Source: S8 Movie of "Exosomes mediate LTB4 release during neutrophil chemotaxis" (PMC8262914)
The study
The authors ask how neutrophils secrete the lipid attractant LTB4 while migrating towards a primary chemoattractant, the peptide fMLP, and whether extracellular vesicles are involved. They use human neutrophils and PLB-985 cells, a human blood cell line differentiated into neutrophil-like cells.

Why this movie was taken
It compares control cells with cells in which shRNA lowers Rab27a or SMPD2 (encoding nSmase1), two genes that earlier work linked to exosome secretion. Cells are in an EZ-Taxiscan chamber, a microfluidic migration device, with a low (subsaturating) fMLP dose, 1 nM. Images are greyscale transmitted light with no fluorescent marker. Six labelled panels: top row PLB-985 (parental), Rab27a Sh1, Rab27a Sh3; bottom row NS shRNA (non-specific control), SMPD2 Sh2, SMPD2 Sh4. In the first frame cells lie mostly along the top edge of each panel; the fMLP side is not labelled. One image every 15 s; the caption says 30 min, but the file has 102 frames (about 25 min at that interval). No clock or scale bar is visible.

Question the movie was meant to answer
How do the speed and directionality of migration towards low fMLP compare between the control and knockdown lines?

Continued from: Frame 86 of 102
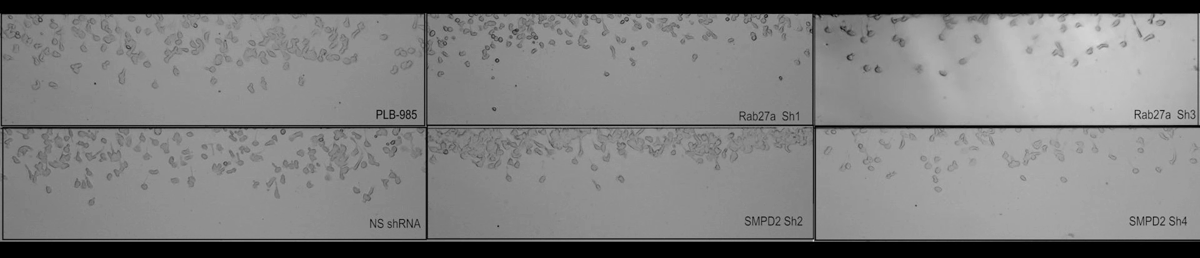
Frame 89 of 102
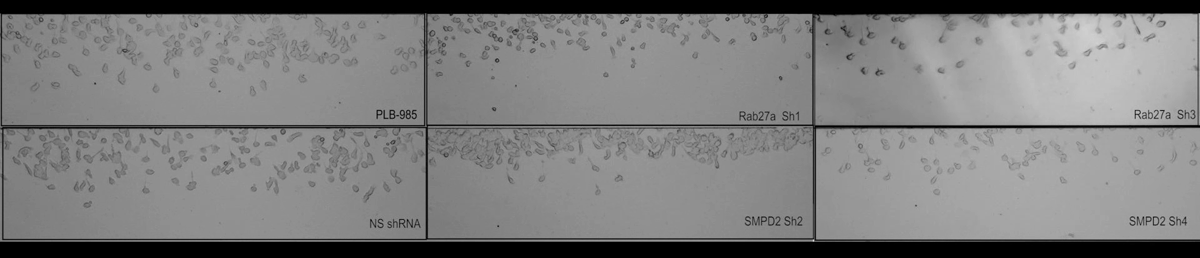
The foremost Rab27a Sh3 cell now loses a little ground instead of resuming its course. Over these 45 s it drifts back toward the start line and sideways by about a third of its length, contracting from a crescent into a compact, slightly pointed shape. Its old front has probably collapsed without a stable new one, leaving weak lateral protrusion and contraction to shift the body.

The lapse remains local. The cell behind it continues obliquely forward by about a third of a length while its faint tail shortens, and two other Sh3 cells gain nearly half a length, one trailing a tail. These neighbours should experience similar fMLP, so internal polarity noise is a likely explanation; uneven LTB4 reinforcement cannot be excluded.

In SMPD2 Sh4, a cell near the edge draws into a teardrop as its body advances slightly on a narrow rear, while a crescent-shaped neighbour stays put. The leading tailed SMPD2 Sh2 cell makes the strongest run, over half a length with a rounded front and its tail straight behind, while the foremost parental and NS shRNA cells gain less. Individual SMPD2-depleted cells can therefore match controls, even though most of their line stays packed near the edge.

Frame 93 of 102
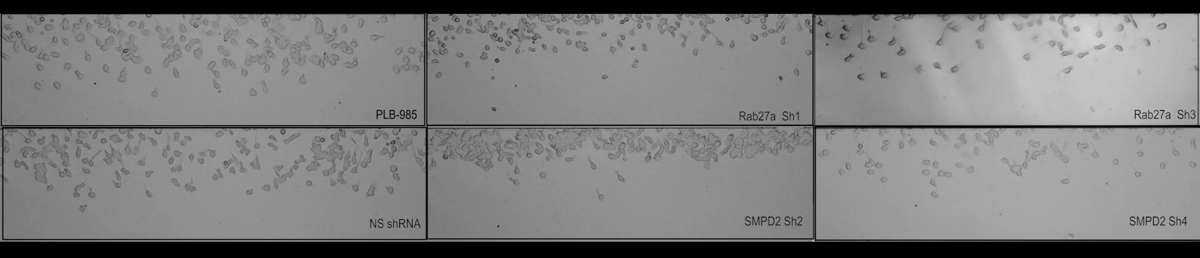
The former Rab27a Sh3 leader now moves backward while retaining some polarity. Over this minute it travels back toward the start line and sideways by about two-thirds of its length, step after step, while lengthening obliquely. Such sustained movement suggests that it has built a new front pointing away from its old course, so my idea of weak drift after front collapse no longer fits well. The cell behind it continues obliquely forward by about three-quarters of a cell length on a faint tail, overtaking it. Opposite courses in neighbours argue for cell-intrinsic polarity errors under weak FPR1 input more than a local loss of fMLP, though uneven LTB4 remains possible.

Another Sh3 cell narrows at the waist as its front half pulls ahead, probably a rear lagging behind protrusion.

In SMPD2 Sh4, the crescent-shaped cell rounds up, then lengthens along the channel axis with little gain. The leading tailed SMPD2 Sh2 cell gains another half length on its straight tail, while the foremost NS shRNA cell inches forward. These are exceptions in a line where the typical Sh2 cell hardly advances, so the Sh2 lag reflects how few cells run, not how the runners perform.

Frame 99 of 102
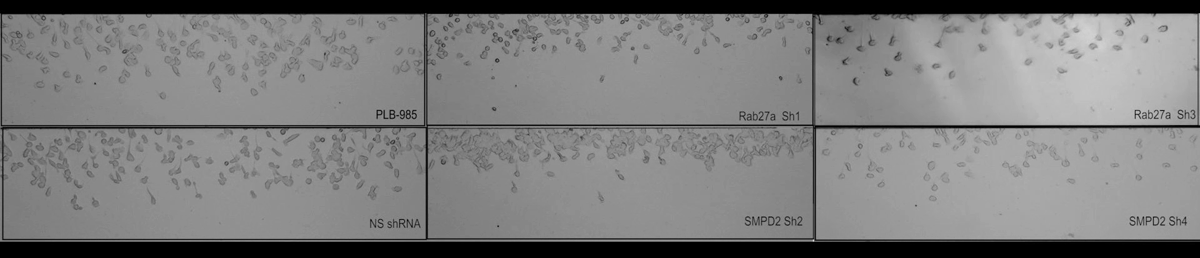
The former Rab27a Sh3 leader stops retreating, so the backward-pointing front I inferred was short-lived or never stable. Over these 90 s it barely changes position, flattening across the channel axis and then compacting. Without one dominant front, actin probably pushes in competing directions while the cortex contracts.

Its neighbour, now clearly ahead, gains over half its length and continues obliquely as its faint tail is drawn in. Another Sh3 cell moves obliquely forward by a similar distance, and the waisted cell advances too, still with a lagging rear. Forward persistence therefore survives Rab27a depletion, probably under direct FPR1 guidance; the stalled cell's lapse looks cell-intrinsic, though weak LTB4 reinforcement could contribute.

In SMPD2 Sh4, one rounded cell advances by about half a length while the clustered cells mainly reshape. Parental leaders gain modestly, and the foremost NS shRNA and SMPD2 Sh2 cells show little forward gain, though two NS cells close behind gain most of a length. Pauses occur in every line, but the groups stand apart: controls are spread through about half the channel, whereas most Rab27a Sh1 and SMPD2 Sh2 cells lie in its first third.

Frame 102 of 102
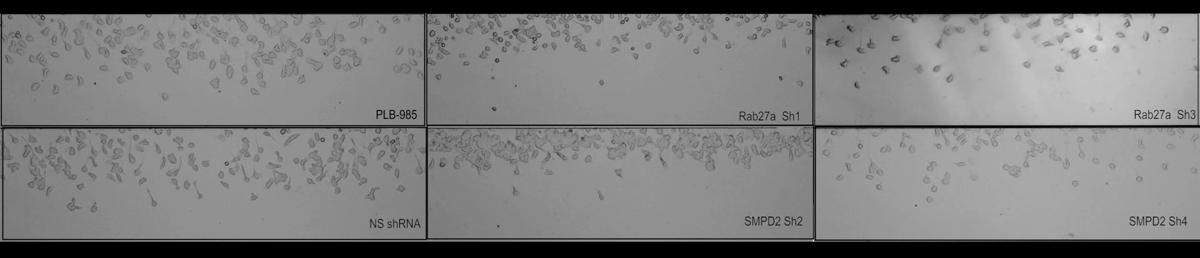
The former Rab27a Sh3 leader starts forward again, gaining about a third of its length over these 45 s as it turns from lying across the channel to an oblique crescent. It has probably begun to rebuild one dominant front, so its lapse looks reversible, as expected if weak FPR1 input lets polarity fail and re-form. Its neighbour gains nearly half a length, and the waisted cell becomes compact, probably because its rear has caught up. Another Sh3 cell stays tethered by a long strand.

The foremost parental and SMPD2 Sh2 cells barely advance, while two NS shRNA leaders, one on a long tail, gain about half a length.

My focus on leaders understated the population pattern. About 90% of the area occupied by parental and NS shRNA cells now lies within the first half of the channel, reaching well across it, whereas the same share of Rab27a Sh1 and SMPD2 Sh2 stays within the first third; Sh3 and Sh4 are intermediate to near control. Sh2 cells have entered in numbers without dispersing, and Sh1 has gained few new entrants. Weaker LTB4 relay would fit both, but unequal starting crowds and many immobile cells in Sh1 leave the cause open.

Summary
Neutrophil-like cells sense fMLP through FPR1, which polarizes actin protrusion at the front and myosin II contraction behind. From other work, secreted LTB4 acts on the releasing cell and recruits neighbours (PMC4711796); neither LTB4 nor vesicles are visible here. At the start, most cells lined the edge and barely moved. By about 3.5 min some were crawling, and by 8 min parental and NS shRNA cells formed a loose leading row. From 8 to 15 min, cells in both control and knockdown lines crept forward as fronts and rears took turns advancing, but typical parental and NS shRNA cells gained most and Rab27a Sh1 cells almost nothing. By 20.5 min, controls had dispersed well into the channel, whereas most Rab27a Sh1 and SMPD2 Sh2 cells stayed nearer the start. Some cells of every knockdown line travelled far, including one Sh1 cell that crossed about three cell lengths, so depletion leaves crawling intact. One Sh3 leader lost its course after 20.5 min, retreated, then started forward again by 25 min.

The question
Controls make the best forward progress, and two of the four knockdown lines fall clearly behind. In 5-min track segments, mean forward progress is about 0.2 cell length per min in parental and NS shRNA cells, slightly lower in SMPD2 Sh4 and Rab27a Sh3 (about 0.17), roughly half in SMPD2 Sh2 and a third in Rab27a Sh1. Directionality (forward gain divided by path) is about 0.5–0.6 in controls, Sh3 and Sh4, 0.33 in Sh2 and 0.22 in Sh1. Speed along the path falls less: by about a fifth in Sh2, Sh3 and Sh4, and by about 40% in Sh1. So Sh2 loses direction more than speed, Sh1 loses both, and the second hairpin for each gene is milder. In the companion movie at 1 µM fMLP, Sh1 and Sh3 advance like controls and Sh2 nearly so, with directionality above 0.5 in every line. The Sh1 and Sh2 deficits therefore depend on low dose and are not a general failure to crawl. That fits lost LTB4 amplification, but does not prove it: each line is one chamber per dose, segments are not independent cells, dense cells are hard to track, Sh1 is crowded and holds many immobile, probably dead, cells, and knockdown levels are not shown. LTB4 rescue and replicates are needed.

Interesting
1. SMPD2 Sh2 cells enter in numbers yet stay in a dense band, while a few tailed cells run as fast as control leaders (frames 83–93). Cells may enter without dispersing because guidance is weak, or because contact and adhesion hold them. At 1 µM the same line also advances first as a packed sheet and then spreads, so a stronger cue can disperse it. The accumulation is clear; its cause is uncertain. Test with matched densities, added LTB4, and adhesion or integrin-blocking assays.

2. The Rab27a Sh3 leader stalls, retreats and recovers (frames 83–102) while neighbours advance. Polarity may fail and re-form within a cell under weak input. I am confident of the reversal, but not of a link to Rab27a, since it is one cell and control cells also turn back at times. Test by imaging an actin or PIP3 reporter and counting reversals in all lines, with or without a BLT1 antagonist.

3. Tail release does not reliably speed a cell: an SMPD2 Sh4 cell drew in its strand between frames 50 and 59, then gained nothing through frame 65, while tailed NS shRNA and Sh2 cells advanced. Front strength may limit speed as much as rear adhesion. In other work, blocking myosin II or ROCK leaves neutrophils elongated with unretracted rears (PMC9630475). I am moderately sure. Test with traction-force imaging and mild myosin II inhibition.

